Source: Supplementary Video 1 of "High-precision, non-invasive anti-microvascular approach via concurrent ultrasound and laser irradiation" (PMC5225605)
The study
The authors apply nanosecond laser pulses and ultrasound bursts at the same time to blood vessels, in chick embryo yolk sac membranes and rabbit ears, and test what the combination does to the vessels.

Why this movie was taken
It films one vein/artery pair on the yolk sac membrane of a living chick embryo (embryonic day 3, cultured in a dish in a 37.5 °C water bath) under combined treatment. Laser: 578 nm, a wavelength absorbed by haemoglobin, 5-ns pulses at 10 Hz, 35 mJ/cm2. Ultrasound: 1 MHz, 10% duty cycle, 0.25 MPa peak negative pressure. Single-panel colour light microscopy, 4x objective, recorded at 25 frames/s; no fluorescent marker is described, and flowing red blood cells can be seen in the vessels. Printed labels give the treatment and mark the vein (upper) and artery (lower); arrows, when shown, give blood flow direction. Treatments in this experiment lasted 6 min; the movie's playback speed is not stated. No scale bar or clock is visible in the first and last frames.

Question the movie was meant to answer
Does either labelled vessel, or the flow in it, change during the combined treatment, and if so how, where and when?

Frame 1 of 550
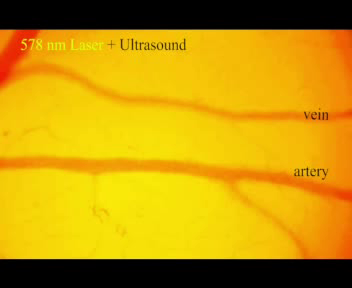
The yolk sac circulation of this day-3 embryo is intact at the start: vein and artery both hold unbroken columns of haemoglobin-rich blood with smooth edges, and no blood has visibly leaked into the membrane. Absorption by red cells makes the contrast, so we see the blood column rather than the wall itself. The artery is the wider of the pair here and gives off a fine twig and a larger side branch; the thinner vein meets a much larger, blood-filled vessel at one end, probably the trunk it drains into.

In chick embryos generally, the heart drives blood out through vitelline arteries into a capillary network, and veins return it carrying oxygen and yolk nutrients. At this age the vessels are mostly endothelial tubes with few supporting mural cells, and arterial flow is faster and more pulsatile.

The experiment uses the red cells as the light absorber. Each 578-nm pulse should heat them abruptly, and the ultrasound's low-pressure phase could then help bubbles form and grow, stressing the endothelium from inside. The vein and artery may differ in response because their diameter, flow and pressure differ. One still cannot show flow speed or direction, so this frame sets the baseline for calibre, filling and wall integrity.

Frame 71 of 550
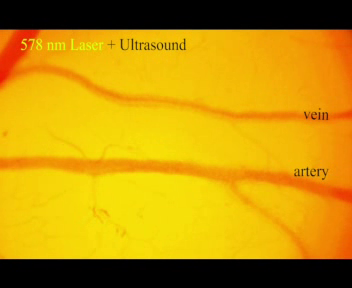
The vein is flowing at the start, and its blood turns uneven after the first visible laser light. Through the first frames faint density streaks travel along it toward the large trunk. Scattered laser light flickers on as bright wedges beside both vessels from about frame 48 to 65, aimed at mid-length. The red cells then separate into dense and pale packets, which still pass toward the trunk, and the vein shows a dense stream along one edge with a paler strip beside it. Slower, disturbed flow would fit this, though it cannot be tied to single pulses.

The small side vessels on the artery also fill. Above the downward twig, two fine branches curve away from the artery's upper edge; one is barely traceable at frame 59, and both are clear by frame 71. New vessels could not form this fast, so existing capillaries have probably filled as local pressure or red-cell distribution shifted, with sharper focus perhaps contributing. The artery's column becomes grainier near its branch points.

Both vessels keep their calibre, with no break, constriction or leak, so the walls have held so far.

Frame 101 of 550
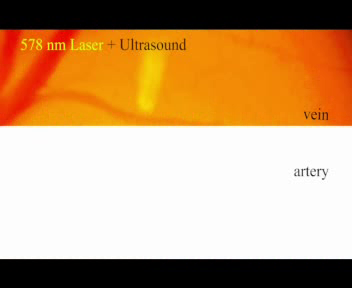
The vein loses much of its red-cell content here, the first large treatment-linked change, but the moment of loss is hidden by a cut. Up to frame 85 dense and pale packets still move along the vein toward the trunk, while a fainter pattern in the artery beyond its twig drifts the opposite way, as expected for a vein/artery pair. At frame 86 the whole field jumps. The vein's apparent absorbance is then about 40% lower at mid-length and its far end, yet its column is no narrower. The blood has therefore been diluted of red cells, or the lumen flattened, without obvious constriction. The surrounding membrane is similarly bright on both sides of the cut, so exposure does not explain it.

The artery beyond its twig is about a sixth narrower after the cut and changes little toward the trunk. Its longer upper branch stands out more, probably through red-cell filling, while its neighbour shows only a short stub. Both main vessels stay continuous, with no pooled blood.

From frame 88 the exposure flickers strongly, probably with the laser firing. At frame 101 a sharp-edged white-out hides the artery, probably a flash caught partway through camera readout, and says nothing about the vessel.

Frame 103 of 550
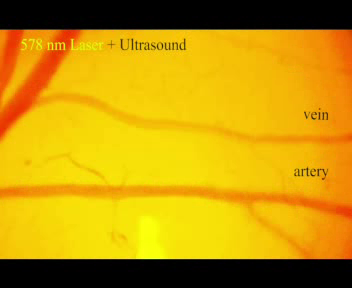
Both vessels remain filled after the flash: once the white-out clears, the artery and the already pale vein hold continuous blood columns along their visible length. Neither shows a break, local pinch or pool of escaped blood, and the vein's red-cell content is the same as just before. This flash therefore caused no visible rupture or blockage. A laser pulse could still have heated red cells or stressed the endothelium below what this view resolves, and any injury may need many pulses to build up.

The blood looks paler by frame 103, but the surrounding membrane brightens with it, so this step reflects exposure and not red-cell loss. The artery's upper fine branch shows a fragmented line of blood, with a gap near its origin and a dark spot near its far end. Sparse or stalled red cells could explain that, but the pattern holds steady across these two frames and cannot be tied to this flash. Two frames are too few to show whether blood is moving.

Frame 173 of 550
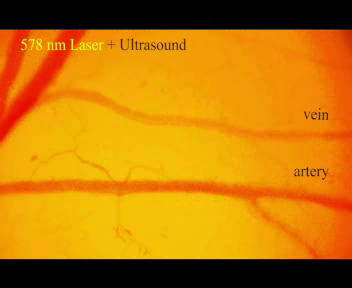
The vein stays pale but stable while the artery beyond its twig grows denser with red cells. The vein runs unbroken to its trunk, with roughly half to three-quarters of its starting absorbance and almost no further loss. The artery keeps its slightly reduced calibre beyond the twig, but its blood there absorbs steadily more, by about 40% over this interval, while the stretch nearer the trunk barely changes. Red cells may be packing more tightly in slower flow past the exposed segment, or plasma may be diverted; the frames cannot separate these. Neither vessel shows a clot, pinch or escaped blood.

The fine arterial branches carry red cells along more of their length. The upper branch is now joined to the artery, its neighbour forms a full arch where there was a stub, and the downward twig ends in a small tuft. The earlier gap was therefore not a lasting blockage. Exposure and focus alter how these vessels show, though intermittent capillary filling remains possible. At frame 138 the darkened view shows a compact bright spot just beside the artery, probably laser light; it does not mean the blood has gone.

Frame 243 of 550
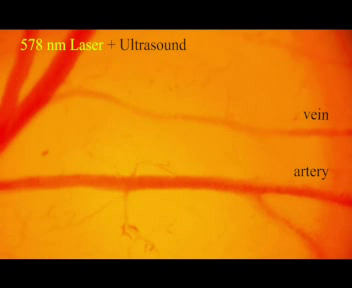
The vein takes a second downward step, this time narrowing as well as paling. Until frame 212 it holds the pale, broad column it has had since frame 86. At frame 213 the field jumps again, and the column is about a quarter slimmer. Its absorbance falls by about 40% near the trunk and at mid-length, but by less than a fifth at the far end. The jump is a cut, so the loss took an unknown time. Just before it, from about frame 199 to 212, the exposure flicker stops, probably because the laser paused. In that pause the vein pales near the trunk, and the artery beyond its twig gives back a little of its extra density.

Across the same cut the artery's longer upper branch loses its visible blood. The neighbouring arch and downward tuft remain visible, so exposure alone cannot explain it. The artery keeps its width and becomes denser.

Day-3 vessels have little muscle, so reduced inflow, partial wall collapse or endothelial contraction are likelier than muscular constriction. Other work on this treatment links cavitation in vessels to coagulation, bleeding and vasoconstriction (PMC9384428). The vein remains continuous, with no visible leak, and whether blood still flows is unresolved.

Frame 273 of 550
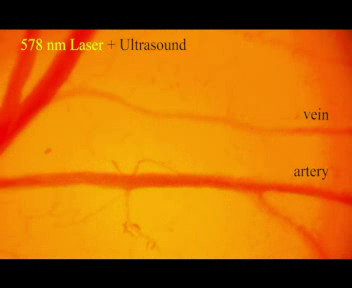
The vein stays thin and pale through two more white-outs, at frames 248 and 265, so its reduced blood column is a sustained state and not a brief dip in filling. It looks slim from near the trunk through mid-length in both bright and dark exposures, with little or no further loss. It remains continuous, and no blood pools beside it. The large trunk stays full, so the deficit is local to this vein and not a general fall in circulation. Lower inflow from its capillaries or a partly collapsed or contracted wall could each maintain it; these frames cannot separate them.

The artery keeps its calibre and its side branch stays filled, while its blood beyond the twig grows a little denser still. Its longer upper branch begins to refill, showing again as a short stub at its base from about frame 263, beside the clearer arch. Its emptying was therefore real but temporary: red cells are re-entering from the arterial end, so the base was not permanently closed.

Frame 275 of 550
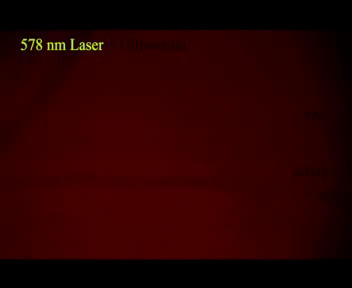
Neither vessel changes detectably in these two frame steps. At frame 274 the vein still holds its thin, pale column, continuous to the trunk and denser at its far end, while the artery keeps its calibre and its filled side branch, with no blood escaping from either.

At frame 275 nearly all light from the membrane is lost at once, while the printed laser label stays bright. This is therefore a change in illumination or camera exposure, probably linked to the laser flashes, and not a circulatory event. The artery and trunk remain just traceable because their thick blood columns absorb the most light. The vein cannot be followed, but a column already this thin and pale would be the first to drop below detection, so its disappearance is not evidence that it has emptied or closed. Whether this pulse worsened the vein's reduced filling can be judged only once the light returns.

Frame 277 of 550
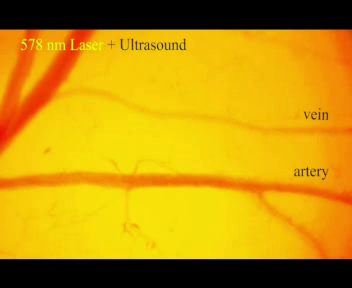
The vein comes through the dark frame still filled. When light returns at frame 276, its thin, pale column runs unbroken to the trunk and stays the same at frame 277. The blackout therefore hid no emptying, closure or rupture, and this moment added no visible damage to the narrowing seen since frame 213. The artery keeps its calibre, and its side branch, upper twigs and downward tuft still hold red cells. No blood has pooled around either vessel.

The pattern along the vein gives a limited clue to the cause. Early in the movie its blood moved toward the trunk, so the denser far end lies upstream and the most depleted stretch downstream. The far end has itself lost about half of its starting absorbance, so reduced inflow must still be considered. The extra loss downstream of the exposed mid-length suggests a local wall response, such as contraction or partial collapse, added to it. Flow at this stage is unresolved.

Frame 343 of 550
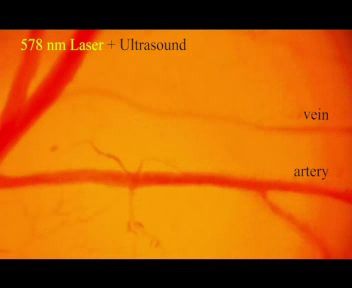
The vein loses still more of its visible blood, so its response is progressing again after the steady stretch around frame 277. Its column thins and pales gradually, and by frame 343 the part nearest the trunk is only just traceable, while the far end stays denser. The trunk and artery remain full, which keeps the deficit local. Progressive wall contraction or collapse, or falling inflow, could each explain it; the darker exposure probably lowers contrast too.

The artery's longer upper branch does the opposite. Its blood-filled length extends stepwise from a stub at frame 277 to a long, dark, wavy line by frame 343, in both brighter and darker views. Red cells are probably refilling an existing capillary, and its dark, uneven look could mean packed, slow-moving cells, though focus may contribute. The neighbouring arch does not strengthen with it, so this looks like a branch-specific shift.

The artery keeps its calibre, and no blood pools around either vessel. Flow itself remains unresolved.

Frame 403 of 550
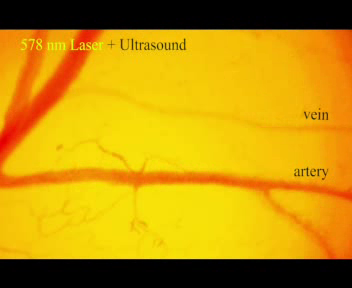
The vein keeps losing visible blood while the artery stays perfused. In similarly bright views, its column fades gradually between frames 363 and 403 until the stretch near the trunk is almost lost against the membrane. The far end is now a thin line too, so the deficit affects more of its length. It still looks continuous and no blood pools beside it, which fits gradual wall narrowing or falling inflow better than rupture. Whether the remaining cells move is unresolved.

The artery and its side branch show no clear narrowing. The artery's blood is much denser beyond its twig than toward the trunk, where it has changed little. Its longer upper branch can now be followed almost to the dark spot, and a fine network below the artery becomes clearer. Both are probably existing capillaries, revealed by red-cell filling or sharper focus.

As the membrane drifts, the trunk and artery appear to merge in a rounded junction. If they do not merely overlap, the trunk may be arterial, so my assumption that it drains the vein is now doubtful. The vein's early flow was nevertheless toward this end, so the thinnest stretch is still the downstream one wherever the vein empties.

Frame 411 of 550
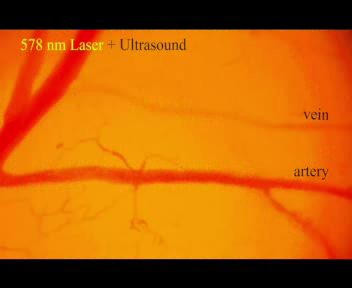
Neither vessel changes detectably over these few frames. The vein stays in its depleted state, with a faint column that is almost lost near the trunk and slightly denser at its far end. It looks equally sparse in brighter and darker exposures, so dim lighting alone does not explain its low red-cell content. The column can still be traced without a definite break and no blood pools beside it. This fits a slow loss of filling better than an abrupt response to a single pulse, but narrowing of the wall and reduced inflow remain equally possible.

The artery and its side branch keep their calibre. The dark segments and end spot of the artery's longer upper branch hold their positions, which would fit packed, stalled red cells, although the interval is too short to show stasis. The fine network below the artery persists in both exposures, while its thin link toward the downward twig is harder to follow at frame 411, probably through lower contrast. The trunk–artery junction still looks continuous, so my doubt about the trunk being venous stands.

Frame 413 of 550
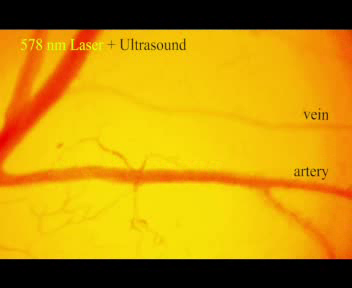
Neither vessel changes detectably over these two frame steps. The vein stays depleted but not empty: in the brighter view at frame 413 its thin column can be followed from the far end almost to the trunk without a definite gap, so some red cells remain along most of its length. No blood pools beside it. All the blood, including that in the artery and trunk, looks paler as the membrane brightens, so this reflects exposure rather than sudden red-cell loss.

The artery and its side branch keep their calibre, and the upper branch's end spot stays in place. The fine link between the lower network and the downward twig is traceable again, which supports my reading that low contrast had hidden it and that the capillary had not closed. Whether the vein's remaining cells are moving, and whether wall narrowing or reduced inflow keeps it so sparse, is still unresolved.

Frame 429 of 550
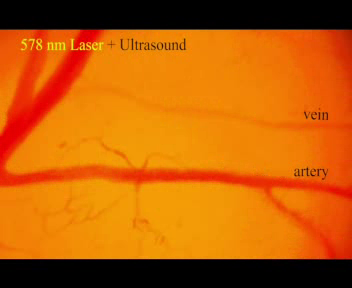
The vein holds its depleted state and neither loses more blood nor refills. Its thin column can still be followed from the denser far end to the faint stretch near the trunk, and looks much the same whether the membrane is brighter (frame 426) or darker (frame 429). The gradual loss of filling seen before frame 403 has therefore slowed or paused, as it did around frame 277. A residual column this stable could mean a narrowed lumen with a trickle of flow, or red cells stranded in a vessel that is no longer perfused; these frames cannot tell which.

The artery and its side branch keep their calibre, with no escaped blood. The dark segments and end spot of its upper branch keep their places relative to the artery, blurring slightly at frame 429 as the membrane shifts. This longer persistence modestly supports stalled, packed red cells there, although a steadily filled capillary would look similar.

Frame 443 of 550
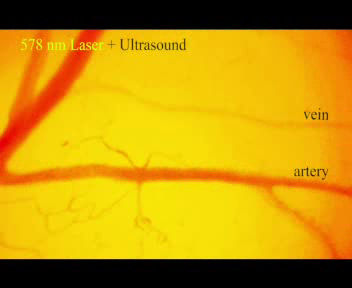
The vein is losing red cells slowly again. Between frame 429 and 443 its column fades by roughly a tenth at mid-length, in both brighter and darker exposures, so this is probably more than flicker; near the trunk and at its far end it hardly changes. At frame 443 it is still a hair-thin line without a definite gap, and no blood pools beside it. The vessel has therefore neither recovered nor ruptured under continuing treatment, which fits a slowly narrowing lumen or falling inflow. Whether its remaining cells move is unresolved.

The artery and its side branch keep their calibre, so the visible depletion remains selective for the vein. The fine network below the artery can be followed into the downward twig near its origin by frame 443, suggesting that this twig feeds it. Brighter, sharper imaging probably reveals these capillaries, with no need for new filling. The upper branch's dark segments and end spot still hold their places, again compatible with stalled red cells but not proof of stasis.

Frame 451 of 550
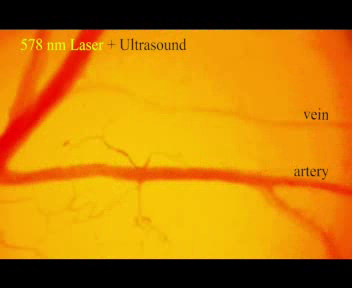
The vein keeps fading slowly. Its column at mid-length and at its far end is again about a tenth paler than just before, continuing the loss noticed by frame 443, while the stretch near the trunk is already so faint that little more can be lost there. It can still be followed from the denser far end toward the trunk in both the brighter view at frame 450 and the darker one at frame 451, with no definite gap and no blood pooled beside it. A slowly narrowing lumen or falling inflow fits, and whether the remaining cells move is unresolved.

The artery and its side branch keep their calibre, and its upper branch keeps the same dark segments and end spot. The fine lower network fades at frame 451 yet was distinct in the darker frame 446, so momentary loss of sharpness explains its disappearances better than low brightness. These capillaries need not have emptied or closed.

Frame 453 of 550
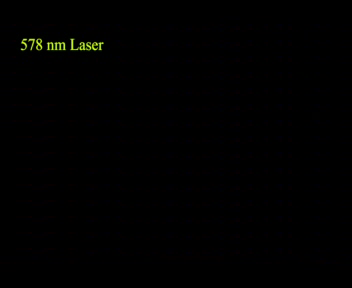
No biological change can be read here. At frame 452, the last lit view, the vein is still depleted: its faint column runs from the denser far end toward the trunk without a definite gap, looking paler as the whole membrane brightens. The artery and its side branch keep their calibre, its upper branch keeps the same dark segments and end spot, and no blood has escaped.

At frame 453 the membrane goes completely dark in one step while the laser label stays bright, so light or camera exposure was lost and the circulation did not stop. This blackout is deeper than the one at frame 275, which left the artery and trunk just traceable, so even full vessels cannot be checked now. The vein came through that earlier blackout unchanged, but whether it does so again, with far fewer red cells left in it, can be judged only once light returns.

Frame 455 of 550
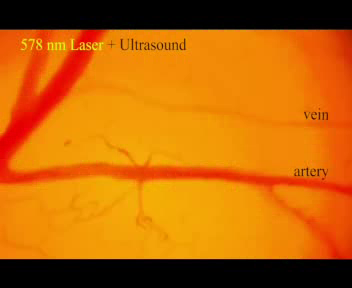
The vein comes through the second blackout in the same depleted state, so this loss of light hid no emptying, rupture or recovery. At frame 454 its faint column again runs from the denser far end toward the trunk. It looks equally thin in the darker frame 455, with no definite gap and no blood pooled beside it, although the last stretch at the trunk is barely above background. A vessel with so few red cells absorbs little 578-nm light, so later pulses probably heat its contents less, and the injury might then limit itself; the frames cannot test this, and the slow fading up to the blackout shows that the loss had not yet stopped.

The artery, its side branch and the trunk stay full, which confirms that the darkness was optical. The artery's upper branch keeps its dark segments and end spot. The faint link between them shows at frame 454 and fades at frame 455 with exposure, so it need not have emptied. Whether cells move in the vein remains unresolved.

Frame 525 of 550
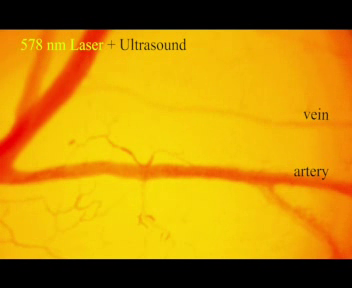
The vein reaches its final depleted level and does not refill when the exposure apparently ends. It fades slightly further up to about frame 470; from frame 471 the exposure flicker and stray laser light stop, so the laser has probably been switched off although the label remains. Its hair-thin column then stays nearly constant to frame 525, faintest near the trunk, with no gap or pooled blood. A change that outlasts the exposure fits lasting wall narrowing or sustained low inflow; flow is unresolved.

The artery beyond its twig behaves differently. Its blood, growing denser since frame 86, reaches more than twice its starting absorbance at about frames 475–480, then pales by about a quarter by frame 525, while the stretch nearer the trunk hardly changes. This local, reversible crowding could reflect slowed flow or red-cell packing during exposure that washes out afterwards.

The downward twig pales over the same period, from about frame 480, and its link to the lower network nearly vanishes after frame 502. Other fine vessels stay sharp, so red cells have probably thinned out there. The upper branch remains continuous to its end spot, which supports an open, filled capillary, although its cells could be stalled.

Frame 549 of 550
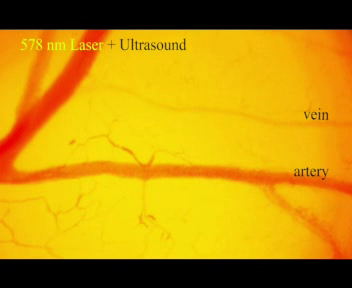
The vein ends the movie still depleted, neither refilling nor closing completely as far as the blood column shows. From frame 525 to 549 its hair-thin line holds steady, with about 15% of its starting absorbance near the trunk and 20–30% at mid-length and its far end, and no pooled blood. The artery and its side branch stay filled. Beyond its twig the artery keeps paling and widens slightly, as if crowded red cells continue to wash out, although it is still denser than at the start; its grainier look may also reflect focus.

The downward twig stays pale without emptying further. One loop of the lower network fades while neighbouring capillaries stay crisp, perhaps through fewer red cells or a shift in focal depth.

Overall, the lasting response is selective for the vein: it pales across the cut at frame 86, narrows across the cut at frame 213, fades slowly to about frame 470, then holds. Sustained narrowing or low inflow, possibly after bubble-driven endothelial injury, would fit. Yolk sac veins generally carry oxygen-rich blood, and oxyhaemoglobin absorbs strongly near 578 nm; with slower flow and a thinner vessel, this might explain the selectivity. Whether any cells still move in the vein remains unresolved.

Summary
The heart of a day-3 chick embryo pumps blood through yolk sac arteries into capillaries, and veins return it. Haemoglobin in red cells absorbs the 578-nm pulses, so the blood itself becomes the heat source; ultrasound could then help bubbles form and stress the thin endothelium. At frame 1 vein and artery hold full, smooth blood columns, and early on the vein's blood moves toward the large trunk. After the first visible laser light its red cells travel in uneven packets. The field jumps at frames 86 and 213, where cuts hide unknown time. Across the first the vein pales by about 40% at mid-length without narrowing; across the second it pales again and slims by about a quarter. It then fades slowly to about frame 470 and stays a faint thread to frame 549, without refilling, a definite gap or visible leakage. The artery stays open. Beyond its twig its blood more than doubles in absorbance by about frame 480, then pales once the exposure flicker ends at frame 471, probably because the laser is off. The blackouts at frames 275 and 453 were optical. Frame numbers give order only.

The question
The movie answers this partly. The labelled vein changes: it loses red-cell content and narrows along its length, most near the trunk, where about 15% of the starting absorbance remains, and it does not recover after the exposure apparently ends. Frames 85 and 86, 212 and 213, 403 and 549 show this in similar light. The labelled artery shows no lasting blockage, break or leak, but beyond its twig it is about a sixth narrower after frame 86 and its blood becomes denser, partly reversing at the end. Flow can be read only early: in the vein toward the trunk, and in the artery beyond its twig, faintly, the opposite way. Whether the vein's flow later slows or stops, and whether wall narrowing or reduced inflow drives the loss, is unresolved. Without laser-only or ultrasound-only treatment here, the change cannot be assigned to the combination.

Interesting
1. The vein's largest losses fall across the two cuts, the first without narrowing. Red-cell dilution or flattening may therefore come before shrinkage. In cultured endothelial vessels this kind of treatment lowers release of the vasodilators nitric oxide and prostacyclin (PMC9384428), which could favour narrowing. I am confident of the steps but not the cause; uncut recording with labelled plasma and red cells would test it.

2. The artery beyond its twig crowds with red cells during exposure and clears afterwards, and the downward twig pales as it clears. The longer upper branch empties across frame 213 and refills from its base by about frame 360. Flow may be slowing and redistributing around the exposed segment. I am fairly sure of the density changes; velocimetry would test the cause.

3. In the companion 650-nm movie the pattern is reversed: a clot forms in the artery and the vein is spared. Stronger absorption by oxygen-rich venous blood at 578 nm and by oxygen-poor arterial blood at 650 nm could explain both, but pressure and fluence also differ. Oxygen-saturation imaging, with both wavelengths tried on one pair, would test this.

